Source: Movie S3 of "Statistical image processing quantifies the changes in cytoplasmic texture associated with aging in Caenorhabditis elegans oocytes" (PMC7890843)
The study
The authors image oocytes inside living C. elegans hermaphrodites on days 1, 2 and 3 of adulthood by Nomarski DIC microscopy, and use image processing to measure the texture of the oocyte cytoplasm.

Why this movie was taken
It is one of three matching time-lapses, one per adult age; this is the 3-day-old adult, filmed about 48 h after the start of fertilization. The strain is wild type (Bristol N2). There is no stain or fluorescent marker: DIC gives grey, shadowed relief from optical phase gradients. In such images the oocyte nucleus is a smooth, round central region and the cytoplasm looks rough. In the hermaphrodite, oocytes move into the spermatheca, are fertilized by stored sperm, and pass into the uterus. Single panel, 40×/0.75 objective, one frame every 60 s; the printed clock runs from 0 to 400 min. Captured at 0.16 µm per pixel, but the file may have been resized; no scale bar.

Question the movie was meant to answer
What happens to oocytes and eggs inside a 3-day-old adult over several hours?

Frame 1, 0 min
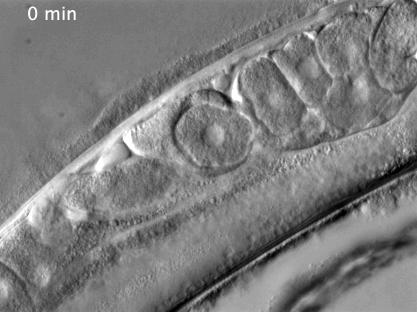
The adult hermaphrodite carries a gonad that works as an assembly line. Each proximal oocyte, filled with yolk and organelles, resumes meiosis in response to a sperm signal, and contractile sheath cells then push it into the spermatheca. There it is normally fertilized before passing to the uterus, where it builds an eggshell and starts dividing; vulval muscles later expel it. This sequence is known from other work. By the third day of adulthood the self-sperm supply is falling, so the recording tests whether oocytes still advance, become normal embryos and leave, or linger.

At time zero the reproductive tract is crowded. A large, rounded cell holds one smooth central nucleus inside granular cytoplasm, and a distinct rim around it could be an eggshell or the surrounding tissue. On one side, closely packed cells press each other into blocks, several with a smooth nucleus; they could be queued oocytes or, given the gaps and lobed contacts, early embryos in the uterus. On the other side lies an elongated granular body, less sharply focused, flanked by smooth pockets that are probably fluid-filled lumen or a spermathecal boundary. Another nucleated cell enters beyond it, possibly the next oocyte. One frame cannot settle the direction of travel or fertilization status; movement and cleavage will.

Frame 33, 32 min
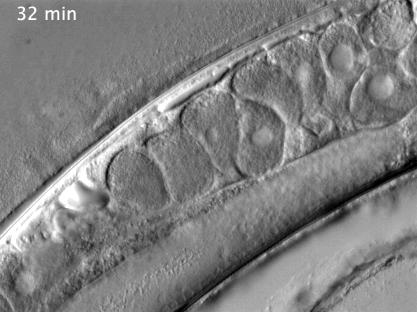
Ovulation is continuing briskly, but the cells it delivers look unfertilized. The left side is the oocyte supply and the crowded side is the uterus. The elongated body at time zero was an oocyte in the spermatheca. It was in the uterus by 1 min, a second entered the spermatheca at 9 min and left by 14, and a third entered at 27 and was out by 32. Sheath contraction probably pushes each one in, and spermathecal squeezing ejects it about five minutes later.

New arrivals show no distinct nucleus, consistent with meiotic envelope breakdown. The first now shows a small, faint one. The formerly rounded cell, three places ahead, loses its nucleus between 2 and 4 min, shows one again from about 18 and enlarges it by 32, without dividing. That loss and return suggests mitotic entry and exit without cleavage. Endomitosis of this kind is known in unfertilized *C. elegans* oocytes in the uterus (PMC5998035), and cells farther along have bigger nuclei still. The earlier rim was not a rigid eggshell: the cell dents as soon as its neighbour arrives. Sperm depletion is the likely cause, though sperm are not resolved.

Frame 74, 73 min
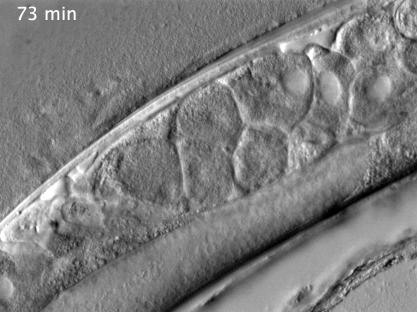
Ovulation has slowed, and the oocyte delivered now probably ruptures. After three deliveries in about half an hour, the next oocyte waited beside the spermatheca with a clear nucleus until 62 min. It rounded up, entered the spermatheca at 64 with its nucleus fading, and squeezed out at 70 as a smooth, sharply bordered wedge against the nearest uterine cell. By 71 its border with the uterine lumen is gone. Coarse granules, probably spilled yolk and organelles, then form a layer around the older cell, which swells back into the space. The cell now nearest the spermatheca is therefore the third arrival. Unfertilized oocytes usually survive this passage (PMC5603424), so forceful squeezing or a weak surface may be involved. A weakening sperm signal could explain the long wait; imaging stress is an alternative.

In the uterus, the two cells with small nuclei lost them in turn, one by about 44 min and the other near 57, and neither cleaved. A focus shift is possible, but envelope breakdown is likelier, as in endomitotic oocytes. A cell farther along instead enlarged its nucleus without dividing, consistent with continued DNA replication.

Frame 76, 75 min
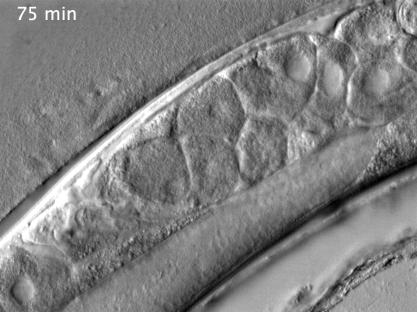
The tract advances no cell in these two minutes. The worm's body shifts slightly, probably through body-wall muscle activity: spermatheca and uterus move together toward the uterine side, and the fluid pocket beside the uterine cells narrows. The contents keep their order, so this is neither ovulation nor egg-laying.

The shift brings more of the next oocyte into view. It lies just outside the spermatheca with a clear, round nucleus, consistent with meiotic arrest before maturation. The spermatheca beside it stays folded and empty. The supply of oocytes is therefore not exhausted, and the next step probably awaits a maturation signal.

No new rounded cell stands at the uterine entrance. A band of coarse granules lies there, wrapped around the third arrival, which supports the idea that the latest oocyte came apart. A faint pale patch at that cell's margin at 75 min could be the start of a nucleus. The farther cells keep single large nuclei. None cleaves, but two minutes is too short to test their fate.

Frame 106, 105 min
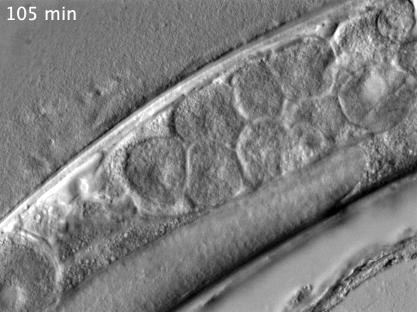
No oocyte is ovulated in these 30 minutes, a sharp contrast with three in the first half hour, so supply is probably limited by the maturation trigger. The spermatheca stays folded and empty. The waiting oocyte keeps a clear nucleus to about 96 min; by 105 it is blurred but still present. Rounding and fading precede ovulation in other work, but the nucleus also slides toward the edge of view.

The cell nearest the spermatheca, the third arrival, forms a nucleus about 45 minutes after delivery. A round clearing lies near its far side from 77 min, moves toward the cell centre by about 85 and persists to 105. One nucleus appears, never a pair, as expected without a sperm pronucleus. The layer of coarse granules stays wrapped around it.

Farther along, two more cells probably enter mitosis without dividing. The narrow cell loses its large nucleus before 90 min, as neighbours displace it, and the upper cell loses its own between about 94 and 100, which suggests envelope breakdown. A boundary beside the upper cell becomes clear while its nucleus is still whole, favouring rearrangement over cleavage. The next cell keeps its large nucleus, so the cycles are not synchronized.

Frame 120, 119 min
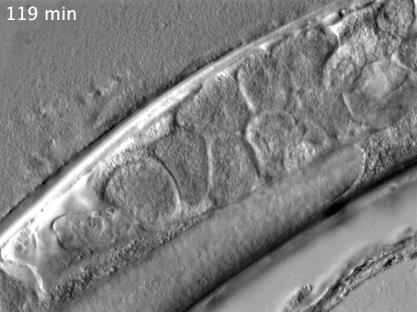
Ovulation resumes about 47 minutes after the previous entry, confirming that the pause was a delayed trigger and not an exhausted supply. The waiting oocyte's nucleus is last seen, blurred, at about 106 min. The oocyte enters the spermatheca at 111, probably pushed by sheath contraction, and shows no distinct nucleus inside it, so maturation with envelope breakdown is likely, although the view edge hid part of the change. By 117 most of it has squeezed into the uterus, so ejection stays fast even when maturation is slow.

This oocyte stays whole: at 119 it is round and sharply outlined, with no distinct nucleus, and the coarse granules left by the ruptured oocyte lie between it and the body wall. A lobed body remains behind it in the spermatheca: perhaps folded wall, or cytoplasm pinched from its trailing end.

The third arrival loses its nucleus at about 106 to 108, before the newcomer flattens it into a column, so squeezing did not hide it. Envelope breakdown after roughly 30 minutes with a nucleus, without cleavage, suggests endomitosis. Farther along, a large nucleus persists and I see no convincing cleavage. Fertilization of the new arrival cannot be judged yet.

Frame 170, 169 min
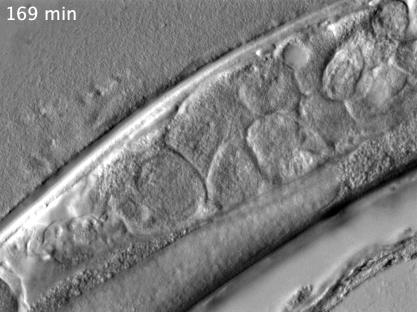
The hermaphrodite ovulates again, and this oocyte too probably ruptures. It enters the spermatheca at 153 min, about 42 minutes after the last, with a round nucleus that fades by about 157, so its envelope probably breaks down late. It squeezes out at 159 with a sharp border against the round cell. By 160 to 162 that border and its outer edge have broken up, and coarse granules spread around the round cell, as after the delivery at 70 min. No new rounded cell remains. A weak maturation signal could set the pace, though nothing here reports it.

The spermatheca again holds the lobed profile it showed just after the previous ejection. That first profile collapsed into folds by 127 min, so it was probably relaxing wall.

The round cell shows no clear nucleus and no convincing cleavage about 50 minutes after leaving the spermatheca, when a fertilized embryo would usually be at or near first division. The ragged boundary beside it is the edge of the spilled material. Crowding wedges the columnar cell toward the body wall.

Deeper in the uterus, the upper cell shows a large smooth nucleus from about 130 min, probably re-formed after the loss seen before 100.

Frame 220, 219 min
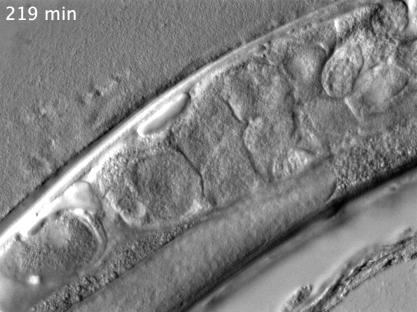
The hermaphrodite starts another ovulation after its longest pause. The spermatheca keeps its scalloped folds through 214 min; a large granular oocyte enters between 215 and 216, and by 219 thin, curved layers hug its leading end. The folds have probably been stretched into these layers as sheath contraction drove the oocyte in, so the lobed profile was most likely folded wall, not retained cytoplasm. A faint smooth patch in the oocyte is probably its fading nucleus, as in the previous one, or overlying tissue. The last entry was at 153 min, so the gap is now about 62 minutes.

In the uterus, coarse granules from the ruptured oocyte stay packed against the round cell without re-forming a cell. The round cell shows no convincing cleavage about 100 minutes after ejection, which strengthens the case that it is unfertilized; its granules look loosely concentric from about 207 min. Deeper in, the large nucleus enlarges by 186 min, then loses its sharp edge by about 204, leaving a diffuse pale patch, without the cell dividing. This could be another endomitotic envelope breakdown, although a focus shift could look similar.

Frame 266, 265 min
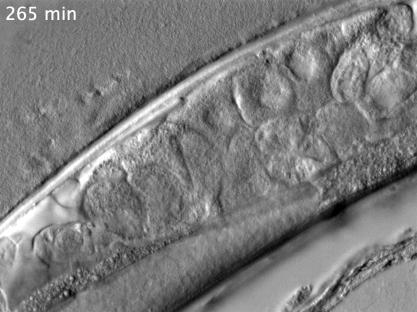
The hermaphrodite delivers two oocytes, about 42 minutes apart, so the lengthening gap I noted earlier was not a steady slowdown. The spermatheca ejects the oocyte it held at 219 between 221 and 222 min and collapses into lobes, then folds. This oocyte stays whole: an oval, granular cell with a sharp outline and no clear nucleus. It squeezes the older round cell into a column and displaces the spilled granules toward the body wall.

The spermatheca stays folded through 258 min. The second oocyte enters at 259, about 43 minutes after the previous entry, and squeezes out at 263 against the oval cell. By 265 the two lie side by side. They could be mistaken for a two-cell embryo, but the passage shows that they are separate oocytes. I see neither pronuclei nor an eggshell.

Deeper in the uterus, a cell shows a smooth nucleus from about 250 min that is large and distinct by 265, without dividing. Its envelope may have re-formed after endomitosis, although the cells shifted around 242 min and could simply have exposed it.

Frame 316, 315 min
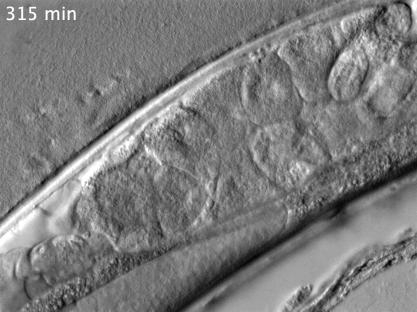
The hermaphrodite ovulates once more, about 41 minutes after the previous entry. The oocyte enters the spermatheca at 300 min and squeezes out at 305. It probably ruptures: from 305 to 307 no border separates it from the nearest uterine cell, and by 308 a pale, coarsely granular rim wraps that cell where a new rounded cell should lie. An intact newcomer hidden out of focus is less likely. By 315 the spermatheca shows the lobed profile seen after earlier ejections.

The two oocytes side by side at 265 min stay undivided. The older one shows a small smooth patch at about 302 to 309, probably a nucleus, some 80 minutes after its delivery.

Deeper in the uterus, two neighbouring cells lose large nuclei in turn without convincing cleavage, one between 265 and 282 min and the other between 290 and 298. The first shows a small smooth patch again by 312, possibly a nucleus re-forming. Loss then return favours endomitosis, though focus drift could mimic part of it. Their timing suggests that each cell runs its own cycle.

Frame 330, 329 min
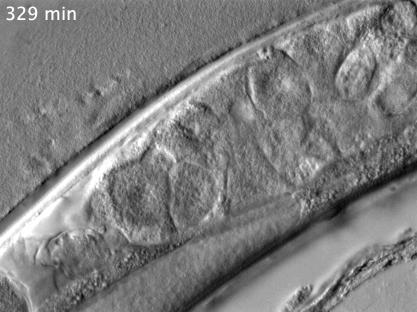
The hermaphrodite delivers no oocyte in these 14 minutes, as expected so soon after the last ovulation. The spermatheca keeps its lobed profile to about 327 min, and its outline has loosened by 329, resembling the wall relaxation after earlier ejections. A curved granular margin now shows on its ovary side. This is probably the next oocyte, but the whole tract shifts with the body, so the margin may only have been exposed.

The two cells nearest the spermatheca become rounder and more sharply separated, without splitting, probably as they recover from being squeezed. A coarse granular rim still wraps the nearer one, as expected of spilled cytoplasm. Granules inside that cell look loosely concentric from about 324 min, perhaps around a cytoskeletal centre, but no nucleus is resolved. It is probably the oocyte delivered near 264, now about an hour old.

Deeper in the uterus, the small smooth patch seen at 315 persists, which modestly supports a nucleus re-forming. Another patch becomes clear beside that cell from about 320; it could be its neighbour's nucleus or an intercellular gap. A brief shift of the contents at 322 min reverses by 324, so body movement or focus explains it better than egg-laying.

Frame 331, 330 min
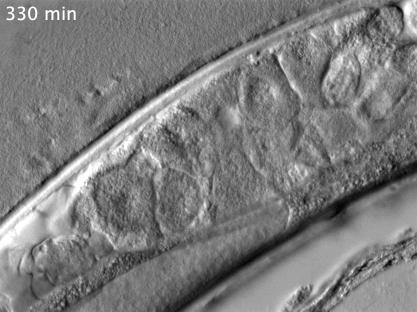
The tract delivers no oocyte in this minute. The spermatheca, uterine cells and adjoining gut slide together toward the ovary side while the worm's outline barely changes. Body-wall muscle contraction is the probable cause. The cells keep their order and none leaves, so this is neither ovulation nor egg-laying.

The spermatheca stays lobed and folded, with no oocyte inside. The curved margin on its ovary side is carried almost out of view by the slide, so its earlier appearance may have reflected body position and is weak evidence that the next oocyte was advancing.

The two cells nearest the spermatheca look slightly more angular where they press on neighbours, as expected of soft cells without a rigid eggshell, but neither divides or shows a clear nucleus. Deeper in the uterus, several cell borders sharpen at once, which a small tilt or focus change explains better than new cleavage. The smooth patches move with their cells and persist, but remain ambiguous.

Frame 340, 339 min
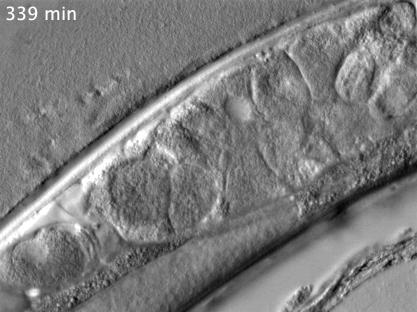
The hermaphrodite ovulates again, about 37 minutes after the previous entry. The spermatheca keeps its empty, lobed folds through 336 min; the oocyte enters at 337 and fills it by 338, so entry takes two minutes or less, probably driven by sheath contraction. At 339 the oocyte is rounded, with nested curved layers around its leading end. These are most likely the spermathecal folds stretched open, as at 219 min. A paler patch in the oocyte could be a remnant nuclear area or overlying wall. The oocyte has not yet entered the uterus.

The tract and gut slide back and forth, so body movement explains the uterine cells' displacement. The two nearest cells stay undivided. The concentric granule pattern in the cell nearest the spermatheca fades by 338, so it was transient or focus-dependent.

Deeper in, one smooth patch becomes rounder, larger and sharper-edged over several minutes. This favours a nucleus re-forming or swelling over an intercellular gap, though focus may contribute.

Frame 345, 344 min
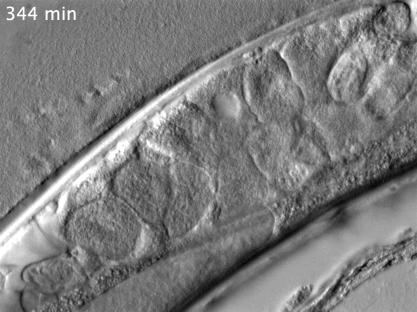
The hermaphrodite completes this ovulation. The spermatheca ejects its oocyte into the uterus, probably by contracting its actomyosin-rich wall while the exit valve opens. The nested folds at the leading end disappear by 340 min. By 341 the oocyte has stretched toward the nearest uterine cell, and by 342 it is outside and already rounding up. It spent only about five minutes in the spermatheca, close to the 3 to 5 minutes reported for young wild-type adults (PMC7340503), so transit stays normal even when ovulations are about 40 minutes apart.

The spermatheca immediately collapses into a lobed, granular body, as it did after the earlier ejections.

This oocyte stays whole, with a sharp border against its neighbour, unlike the one delivered at 305. The soft newcomer presses that neighbour from a rounded shape into a wedge. The paler patch inside it fades during the squeeze; a vague pale streak remains by 344, but no sharp nucleus. Whether sperm entered cannot be judged yet. Deeper in the uterus, the round smooth patch persists, probably as a nucleus, and no cell visibly cleaves.

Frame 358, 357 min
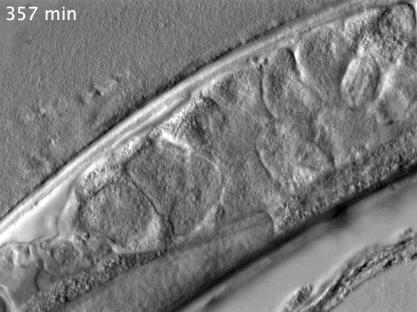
The hermaphrodite delivers no further oocyte in these 13 minutes, as expected so soon after an ovulation. The spermatheca loosens from its lobed, sharply outlined profile into smaller folds by about 350 min, repeating the wall relaxation that followed earlier ejections. The tract slides slightly toward the uterus, exposing a curved margin on the ovary side by 357; it could be the next oocyte, but body position could explain it.

The newest uterine cell stays rounded. Its pale streak fades by 346 and a vague paler centre appears near 348, but no nucleus resolves by 357, so its fertilization status is still open. The border between the next two cells fades after 346. They more likely overlap or tilt out of focus than fuse.

Deeper in the uterus, the round nucleus loses its sharp edge from about 348 and is no longer distinct by 357, without visible cleavage. This fits another endomitotic envelope breakdown, although drift out of focus could contribute.

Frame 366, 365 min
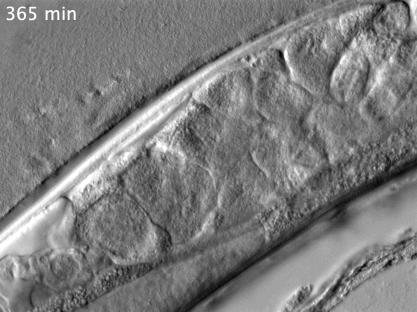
The hermaphrodite ovulates no oocyte in these eight minutes. The spermatheca stays folded and empty about 23 minutes after its last ejection, well inside the usual gap of about 40 minutes, so the wait fits a slow maturation trigger. The curved margin seen on its ovary side at 357 min slips out of view as the tract slides that way, so body position probably exposed it and it says little about the next oocyte.

In the newest uterine cell, granules look faintly concentric by about 364 min, roughly 22 minutes after it left the spermatheca. The clearer pattern near 324 was in a cell probably about an hour old, so this is not a stage tied to one age; it could reflect focus or a cytoplasmic state that recurs. I still see no nucleus, pronuclei or rigid eggshell, so fertilization remains undecided.

Deeper in the uterus, the nucleus lost by 357 min has not clearly re-formed, and no cell visibly cleaves.

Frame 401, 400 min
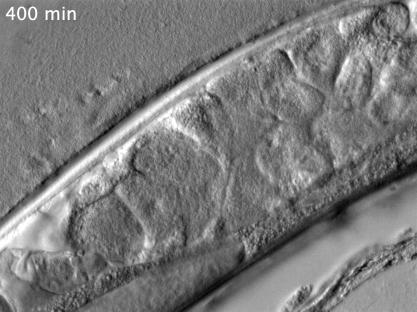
The hermaphrodite ovulates once more, about 40 to 45 minutes after the previous entry, so its slow rhythm holds to the end. The spermatheca is folded at 377 min, filled by a granular oocyte at 382, and lobed again by 388 with a new cell beside it in the uterus. Transit again takes only minutes.

The newcomer squeezes the previous arrival from a rounded shape into a column, which argues against a rigid eggshell. That older cell shows a small, smooth central patch from about 377 min, clearest at 382 and faint by 400. It is probably a single nucleus re-forming after meiosis, though focus could affect its visibility. I see neither paired pronuclei nor cleavage by 400 min, nearly an hour after ejection, which favours an unfertilized oocyte without proving it.

Deeper uterine cells round up and shift without convincing division. In this aging adult, oocyte supply and ovulation therefore continue, while the followed cells show no clear embryonic development, probably because sperm are depleted.

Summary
The gonad arm acts as an assembly line: a maturation signal releases an oocyte from meiotic arrest, sheath contraction probably drives it into the spermatheca, and spermathecal squeezing ejects it into the uterus. Eleven oocytes are delivered in 400 min. The first was in the spermatheca at time zero; the others entered it at about 9, 27, 64, 111, 153, 215, 259, 300, 337 and 381 min. Gaps were 9 and 18 min at first, then mostly 37–47, with one of about 62. Transit stayed quick, usually five to seven minutes, and the wall then collapsed into lobed folds. A waiting oocyte's nucleus stayed visible to about 106 min before entry at 111, and others faded inside the spermatheca. Two oocytes, and probably a third, came apart on delivery (70, 160 and 305 min), leaving coarse granules around older cells. The intact ones deformed under each newcomer, and single nuclei appeared, enlarged, vanished or reappeared without convincing cleavage. This suggests unfertilized oocytes undergoing endomitosis, the known outcome after sperm depletion (PMC5998035).

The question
The movie answers this largely. Over several hours, the day-3 adult keeps ovulating, and the oocytes either rupture or accumulate in the uterus as deformable cells with no convincing eggshell, paired pronuclei or cleavage. The matching day-1 and day-2 movies show cleaving embryos with firm outlines; on day 1 first cleavage comes about 50 minutes after spermathecal entry, so cleavage here should have been visible. The third arrival's single nucleus at 85 min, the intact wedge at 70 that is granules by 72, and the crowded uterus at 400 show this best. Sperm depletion is the likely explanation, but sperm and chromosomes are not visible, and imaging stress could contribute. I saw no egg-laying, and cells leaving the view cannot be followed. One animal per age cannot establish an effect of age.

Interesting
1. Some oocytes rupture on leaving the spermatheca. Unfertilized oocytes usually pass with little damage, whereas fertilized eggs lacking the chitin layer are often crushed (PMC5603424); oocytes are also crushed when the exit valve opens poorly (PMC7340503). Fragile surfaces, a stiff valve, or fertilization with a failed eggshell could each explain it. Confidence is high for the first two, moderate for the third, low for the cause. Valve and membrane reporters, plus a chitin and DNA stain, would separate these.

2. Ovulation does not become rare. The gaps after the first half hour are no longer than the roughly 55–65 min in much of the day-1 movie, although animals without sperm usually ovulate much less often. Sperm that cannot fertilize still trigger ovulation in other work (PMC7340503), so a residual sperm signal is possible. Confidence is high for the rhythm, low for its cause. Counting sperm and varying mounting and illumination would test this.

3. Uterine cells hold a nucleus for about 25–30 minutes and then lose it without cleaving (18–44, about 33–57 and 77–107 min in three cells), each on its own schedule. This suggests independent endomitotic cycles of similar length. Confidence is moderate, because focus can mimic nuclear loss. Histone and nuclear-envelope reporters, imaged in three dimensions, would show DNA content and envelope breakdown.

